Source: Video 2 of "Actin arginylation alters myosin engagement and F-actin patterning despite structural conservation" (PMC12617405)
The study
The authors ask how N-terminal arginylation of actin affects filament structure, interaction with myosin-II and actin function in cells. For the cell work they edited the only actin gene (act1) of fission yeast, Schizosaccharomyces pombe, so that all the actin in the cell has a chosen N terminus.

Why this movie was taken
To compare cytokinesis, an actomyosin-driven process, in the two strains. Left panel, labelled MEEE: control cells whose actin starts with the unmodified sequence MEEE. Right panel, labelled REE: cells whose only actin is the arginylated form, starting with REE. Green is Rlc1-3GFP, the myosin regulatory light chain, a marker of the cytokinetic actomyosin nodes and ring. Magenta is mCherry-Atb2 (tubulin), used as a marker of the mitotic spindle. Live spinning-disk confocal imaging at 30°C, z-step 0.5 µm; one frame every 3 min, printed clock 0 to 90 min. Scale bar 1 µm. Neighbouring cells may be partly in view.

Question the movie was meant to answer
Does the behaviour of the actomyosin ring over time, and the timing of cytokinesis, differ or not between MEEE and REE cells?

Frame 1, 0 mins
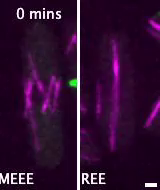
Fission yeast divides by tightening a ring of actin and myosin-II around its middle. From work on wild-type cells, myosin-II, including its light chain Rlc1, joins cortical nodes at the cell equator as mitosis begins. Formin-built actin filaments let myosin pull these nodes into a ring, which matures while the spindle elongates, then constricts as the septum grows inward. Actin's acidic N terminus helps myosin bind, so arginylation, which puts a positively charged residue there, could plausibly alter ring assembly, tension or constriction. Because act1 is the only actin gene, every filament in the REE cell carries the change. The spindle, seen with mCherry-Atb2, provides a mitotic clock against which to time the ring in each strain.

Both central cells are still in interphase. Their tubulin forms bundles along the long axis, several overlapping near the middle of the MEEE cell and one prominent bundle spanning much of the REE cell, rather than a compact nuclear spindle. That difference probably reflects ordinary cell-to-cell variation. Rlc1 is only faint and diffuse in both, with no clear equatorial nodes or ring. A neighbour beside the MEEE cell has concentrated Rlc1 into a bright spot, probably part of a division ring cut off by the panel edge.

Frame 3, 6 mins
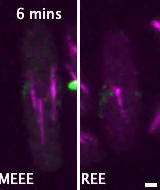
The REE cell is entering mitosis: it takes its interphase microtubules apart and probably starts a spindle from the freed tubulin. Its long bundle has thinned almost to nothing by 3 min while a diffuse tubulin haze fills the cytoplasm. By 6 min a short, compact tubulin structure with one bright end sits near mid-cell, most likely the early spindle. Faint Rlc1 puncta now form a broad, patchy band at the cortex around it, as expected for myosin-II joining equatorial nodes before they condense.

The MEEE cell also gathers weak Rlc1 on both sides of its equator by 6 min, yet keeps long interphase bundles and has no recognisable spindle. In wild-type cells, myosin reaches nodes shortly before the spindle poles separate, so it is probably just behind. This offset reflects where each cell was in its cycle, so ring timing should be counted from each spindle's appearance. Arginylated actin does not prevent myosin from reaching the equatorial cortex.

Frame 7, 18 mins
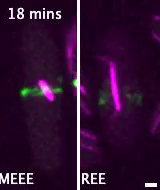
The MEEE cell condenses its myosin nodes into a ring, while the REE cell enters anaphase without one. MEEE forms a compact spindle by 9 min, about 3 min after REE. Its broad band of Rlc1 then gathers into brighter equatorial foci at 12 to 15 min and a narrow line across the cell by 18 min, while the spindle is still only about 2 µm long. Myosin is probably pulling nodes together along actin filaments from neighbouring nodes.

The REE spindle stays short through 15 min, then roughly doubles to about 4 µm by 18 min, marking anaphase B; a faint fibre at one pole is probably an astral microtubule. Its Rlc1 remains dim, patchy and spread along the cortex. Being further through mitosis, REE should not be behind, so assembly looks delayed in this cell. Weaker myosin pulling on arginylated filaments could explain this, as could fewer filaments or less myosin at the nodes. Spindle elongation shows that anaphase does not wait for the ring.

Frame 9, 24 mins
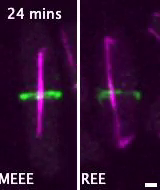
The REE cell pulls its myosin into a ring late in anaphase B, and one side before the other. At 21 min, with the spindle already near 7.5 µm, Rlc1 forms a thin line on one side of the spindle but is still a broad patch on the other. By 24 min ring Rlc1 has roughly doubled and spans the cell as an uneven line, with a faint stretch and a tail trailing along one side, probably nodes or strands not yet drawn in. MEEE myosin instead thickens into a bright, compact band as its spindle grows from about 2 to 7 µm.

Both cells held a short spindle for about 9 min, then elongated it at about 0.9 µm per minute, so the mitotic clock appears normal and the lag lies in the ring. Counted from spindle appearance, a narrow line across the cell takes about 9 min in MEEE and 18 min in REE, within the 3 min sampling. Arginylated actin therefore permits compaction, but probably with weaker or less coordinated pulling; REE's dimmer Rlc1 also allows too little myosin. Neither ring has narrowed, so constriction has not visibly begun.

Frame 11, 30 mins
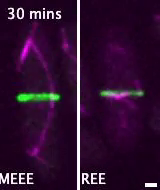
The REE cell finishes its ring just as it leaves mitosis. By 27 min its spindle has broken down, leaving tubulin only near the two former poles, while Rlc1 has closed the faint stretch and drawn in the tail to form a thin, fairly even line. That is about 21 min after spindle appearance, so mitotic exit does not wait for a timely ring. By 30 min tubulin has moved to the equator, with short fibres spreading from the ring. This is probably the post-anaphase array, which in wild-type cells grows from nucleation sites anchored at the ring. The late REE ring therefore probably still works as a scaffold.

MEEE stretches its spindle to nearly 10 µm by 27 min; by 30 min only a thin, bowed fibre links the poles, probably the spindle coming apart, with bright, probably astral, microtubules at one pole. Its ring stays brighter and thicker than REE's. Both rings still span about 3.6 µm, so neither has measurably constricted, and the constriction comparison remains open.

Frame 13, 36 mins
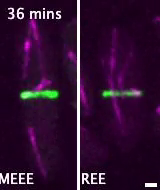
Both cells now begin visible constriction, MEEE more clearly. The MEEE ring narrows from about 3.7 to 3.5 and then 3.3 µm while its Rlc1 stays dense, bright and compact. REE's thinner, dimmer ring goes from about 3.7 to 3.4 µm, all after 33 min; this is only slightly more than the measurement blur, so its onset is provisional.

Counted from spindle appearance, onset falls at roughly 24 min in MEEE and 27 to 30 min in REE, so much of the assembly lag seems absorbed: REE narrows 6 to 9 min after closing its ring, whereas MEEE held a ring for about 12 to 15 min. Counted from spindle breakdown, REE still lags, since it waits 6 to 9 min while MEEE narrows as its last spindle fibre disappears. In wild-type cells septum and furrow ingress slowly from early anaphase B and about three times faster once the spindle breaks [PMC5993333], so mitotic-exit signalling (the SIN) and septum synthesis probably set onset together with ring readiness.

REE's microtubules fan out from the ring at 33 min and become long bundles crossing it by 36 min, supporting a working post-anaphase array. MEEE has lost its pole-to-pole spindle by 36 min, and a short tubulin bundle now lies obliquely across its ring, probably starting the same array.

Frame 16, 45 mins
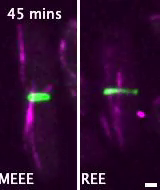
The MEEE ring is now constricting steadily, while the REE ring is closing much more slowly. MEEE goes from about 3.3 to 2.1 µm across in 9 min, with its Rlc1 staying dense and bright. REE shrinks only from about 3.4 to 3.0 µm, but does so gradually, which firms up the provisional onset. That makes REE roughly three times slower over this interval, so its ring defect extends beyond assembly.

REE's myosin is also uneven, brighter on one side and sparse on the other, and its total Rlc1 in the ring holds steady. Uneven myosin need not mean uneven tension, which nothing here reports. In wild-type fission yeast, septum growth largely limits closure against turgor, and ring tension is thought to stimulate and guide that growth. A partly active Myo2 mutant also slows closure [PMC5300900], so weak myosin pulling on arginylated actin could plausibly do the same; low myosin content or a separate septum defect remains possible.

MEEE microtubules now form long bundles on both sides of the ring, a post-anaphase array like REE's. Failure to make this array therefore does not explain slow closure, and losing it does not slow wild-type rings [PMC10047812].

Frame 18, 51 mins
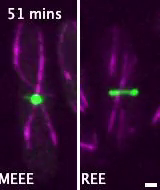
The MEEE cell has nearly closed its ring, while the REE ring is only partway in. MEEE narrows from about 2.0 to 1.4 to 1.0 µm, ending as a compact dot near the resolution limit, so its final opening may be smaller. Rlc1 stays bright, suggesting that much of the myosin is retained and concentrated as the circumference shrinks. Faint Rlc1 along the division plane beside the dot is probably myosin left on the new septum membrane. Microtubule bundles from both halves now converge on the dot, as expected if the post-anaphase array remains tied to the ring and the ingrowing septum funnels it inward.

REE shrinks from about 3.0 to 2.6 µm, a bit under half MEEE's rate. Its Rlc1 is now bright at both edges, as expected for an intact ring viewed side-on, so the one-sided pattern was transient. Its total Rlc1 in the ring has hardly changed since about 36 min, so this ring brightens mainly by spreading its myosin evenly over a shrinking circumference. Arginylated actin thus still supports continuous constriction, probably with less force or slower septum growth.

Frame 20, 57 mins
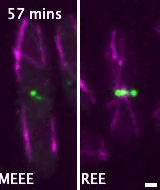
The MEEE cell finishes constriction and dismantles its ring. Rlc1 is a compact dot of about 0.9 µm at 54 min, then by 57 min a much dimmer speck with a fainter fragment, as expected when myosin leaves after closure. That drop comes about 48 min after spindle appearance, after about 21 to 24 min spent constricting. Its microtubules also loosen from the division site: only one bundle still approaches the dot at 54 min, and at 57 min none reaches it, the bundles lying mostly lengthwise in each half. This may be only a temporary loss of contact, but it fits a post-anaphase array becoming two interphase arrays, although the halves have not visibly separated.

REE, 51 min after its spindle appeared, still has a 2 µm ring, down from 2.6 µm. It closes at nearly 0.1 µm per minute, so closure is slow but not stalled. Its microtubules still converge on the ring, where tubulin now overlaps Rlc1, indicating that array release is also later, perhaps because it follows closure.

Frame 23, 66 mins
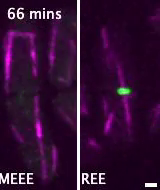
The MEEE cell clears the last myosin from its division site, while the REE ring is still closing. MEEE keeps a dim Rlc1 speck through 63 min and has lost it by 66 min, leaving only diffuse signal. Tubulin again touches that speck at 60 and 63 min, so contact is intermittent until the remnant disperses. By 66 min lengthwise bundles occupy each half, one apparently bending around the cell end. The halves now meet at a slight kink, perhaps early separation as the septum is digested.

REE narrows from about 2.0 to 1.3 µm, still under 0.1 µm per minute, while Rlc1 stays bright and compacts into a short bar. Constriction has taken at least 30 min, against about 21 to 24 min in MEEE. A microtubule bundle still meets the ring on each side, so its array remains engaged. Arginylated actin therefore supports continuous but slow closure, from weaker tension or slower septum growth.

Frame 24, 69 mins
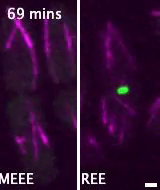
The REE ring reaches the end stage of constriction, where MEEE was at about 51 to 54 min. Its Rlc1 shortens from a bar of about 1.3 µm to a bright oval near 1.0 µm, close to the resolution limit, so a small opening may remain. Reaching this size took about 63 min from spindle appearance, against about 42 to 45 in MEEE, and about 33 to 36 min of constriction against about 18 to 21. Arginylated actin therefore supports nearly complete closure at a little over half the control speed, about 0.07 against 0.13 µm of diameter per minute.

REE's microtubules also loosen from the ring: the bundle on one side no longer reaches it, and only a thin oblique fibre approaches from the other. MEEE looked similar at 54 min, so release probably follows ring size rather than elapsed time, although contact may return as it did there.

MEEE has no Rlc1 at the septum. The diffuse signal that used to run across its division plane now dips sharply there, so a finished septum, perhaps beginning to split, probably parts the two cytoplasms about 12 min after its ring was dismantled. Bundles rearrange within each half, meeting at one cell end, as expected of interphase arrays.

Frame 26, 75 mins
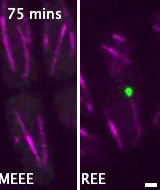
The REE cell has probably all but closed its ring, but has not yet dismantled it. Its Rlc1 oval shrinks from about 1.0 to 0.8 µm by 72 min and then barely changes, as expected once a ring is too small to resolve, so the exact moment of closure is hidden. The myosin stays bright at 75 min, 69 min after spindle appearance, whereas MEEE had lost most of its signal by about 48. Faint Rlc1 beside the dot at 72 min is probably myosin left on the septum. The dot also shifts about 0.5 µm sideways, from off-centre closure or cell movement.

REE's microtubules approach the dot from both halves at 72 min, but by 75 min only one bundle ends beside it and those in the other half lie obliquely away. This supports intermittent release around closure, as in MEEE.

MEEE's halves are now parted by a deepening gap in the cytoplasmic signal, consistent with daughter-cell separation under way. Each keeps its own interphase bundles that grow and rearrange, with no Rlc1 returning to the septum.

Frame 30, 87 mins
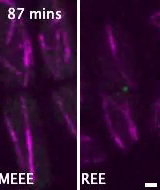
The REE cell now dismantles its ring, the step MEEE began by 57 min. Its bright Rlc1 dot dims and splits into two lobes by 78 min, fades further by 81 min, and from 84 to 87 min is only a small, faint speck. Such a quick loss after long, steady brightness points to myosin leaving once the ring has closed rather than bleaching. Counted from spindle appearance, the drop comes at about 72 min in REE and 48 min in MEEE. The remnant has now lasted 9 min since that drop, by which time MEEE's had gone, so final clearance may be slightly slower too. Arginylated actin mainly delays assembly and closure, with no obvious block to myosin release.

REE's microtubules settle into lengthwise bundles in each half, although thin fibres still reach toward the speck at 81 and 87 min. This is the same intermittent contact MEEE showed, and probably a return to interphase arrays. MEEE's separated halves stay in interphase, their bundles rearranging without any Rlc1 at the septum.

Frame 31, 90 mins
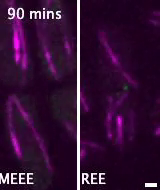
The REE cell still has a little myosin at its division site at the end of the movie, 84 min after its spindle appeared. The faint, slowly fading Rlc1 speck has persisted for 12 min since the sharp drop at 78 min, whereas MEEE's was gone within 9. Final clearance may therefore also be slower in REE, although one dim speck is weak evidence. One microtubule bundle now reaches the septum just beside the speck and a thinner fibre approaches from the other half, so contact remains intermittent while other bundles lie lengthwise.

MEEE's halves stay in interphase, with two bundles in one of them meeting at its new cell end, across the gap from its sister. REE shows no comparable gap yet, but its faint cytoplasmic signal makes one hard to see.

In this pair, arginylated actin permits every step, but ring assembly takes about twice as long, and constriction to myosin loss takes roughly 42 to 45 min against about 24, with similar spindle elongation. Weaker myosin-actin pulling is a plausible cause, but force was not measured, and less myosin or slower septum growth could contribute.

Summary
Fission yeast divides by gathering myosin-II nodes into an equatorial actomyosin ring, then closing it, in wild-type cells together with inward septum growth. Spindles appeared at about 6 min in REE and 9 min in MEEE, and later elongated at similar rates, giving each cell a mitotic clock. MEEE condensed Rlc1 into a narrow line by 18 min and a bright, compact ring by 24 min. REE kept myosin scattered through much of anaphase, had an uneven line at 24 min, and completed its ring at about 27 min, as its spindle broke down. Both began visible narrowing at about 33 to 36 min. MEEE reached a compact dot by 51 min, lost most of its Rlc1 by 57 min and the rest by 66 min; from 69 min a gap in cytoplasmic signal parted its halves. REE reached a similar dot only at 69 min, lost most Rlc1 by 78 min and kept a faint speck at 90 min. Both cells built post-anaphase microtubule arrays at the ring, then returned to interphase-like bundles.

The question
Yes, ring behaviour and timing differ in this pair. From spindle appearance, a narrow Rlc1 line took about 9 min in MEEE and 18 in REE (18 and 24 min frames). Visible constriction began at roughly 24 versus 27 to 30 min, ran at about 0.13 versus 0.07 µm of diameter per minute, and took about 24 versus 42 to 45 min until myosin loss (57 and 78 min frames). The 51 min frame shows the contrast best: a dot in MEEE, an open ring in REE. Thus REE is slow in assembly and closure, yet completes both. The movie answers only partly for the strains: it follows one cell each, every 3 min, and cannot show whether reduced myosin pulling is the cause. The study's gliding-assay movie points that way, since fewer arginylated β-actin filaments travel on nonmuscle myosin-II than control filaments. Both strains carry Rlc1-3GFP, which worsens a weak Myo2 mutant but not wild type [PMC5300900], so the tag could exaggerate a mild defect.

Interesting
First, visible constriction starts at similar times from spindle appearance although REE's ring is finished much later. Counted from spindle breakdown, however, REE waits 6 to 9 min while MEEE narrows at once. Mitotic-exit signalling and ring readiness may both set onset. In wild-type cells ingression starts slowly in early anaphase B and speeds up after spindle breakdown [PMC5993333], so the first phase may be unresolved here. Confidence is moderate; test by imaging a SIN reporter, a septum marker and Rlc1 in many cells.

Second, microtubules stay focused on the ring until it is nearly closed, in MEEE around 51 min and REE around 66 min, then contact becomes intermittent. Array release may depend on closure rather than elapsed time. Confidence is moderate; test by halting constriction with a septum-synthesis inhibitor and tracking γ-tubulin at the ring.

Third, REE's total ring Rlc1 rises about threefold from 21 to 36 min, then stays level to 54 min while the ring shrinks. Myosin therefore seems to arrive late but mostly before constriction, and later brightness is redistribution and concentration. Rlc1 serves both Myo2 and Myp2 [PMC7710916], and Myp2 joins wild-type rings late, about 18 min after spindle poles separate [PMC10047812], so part of the rise may be Myp2. Confidence is low, since brightness is uncalibrated, partly saturated and dimmer throughout the REE panel. Test by measuring tagged Myo2, Myp2 and actin separately in 3D across cells.

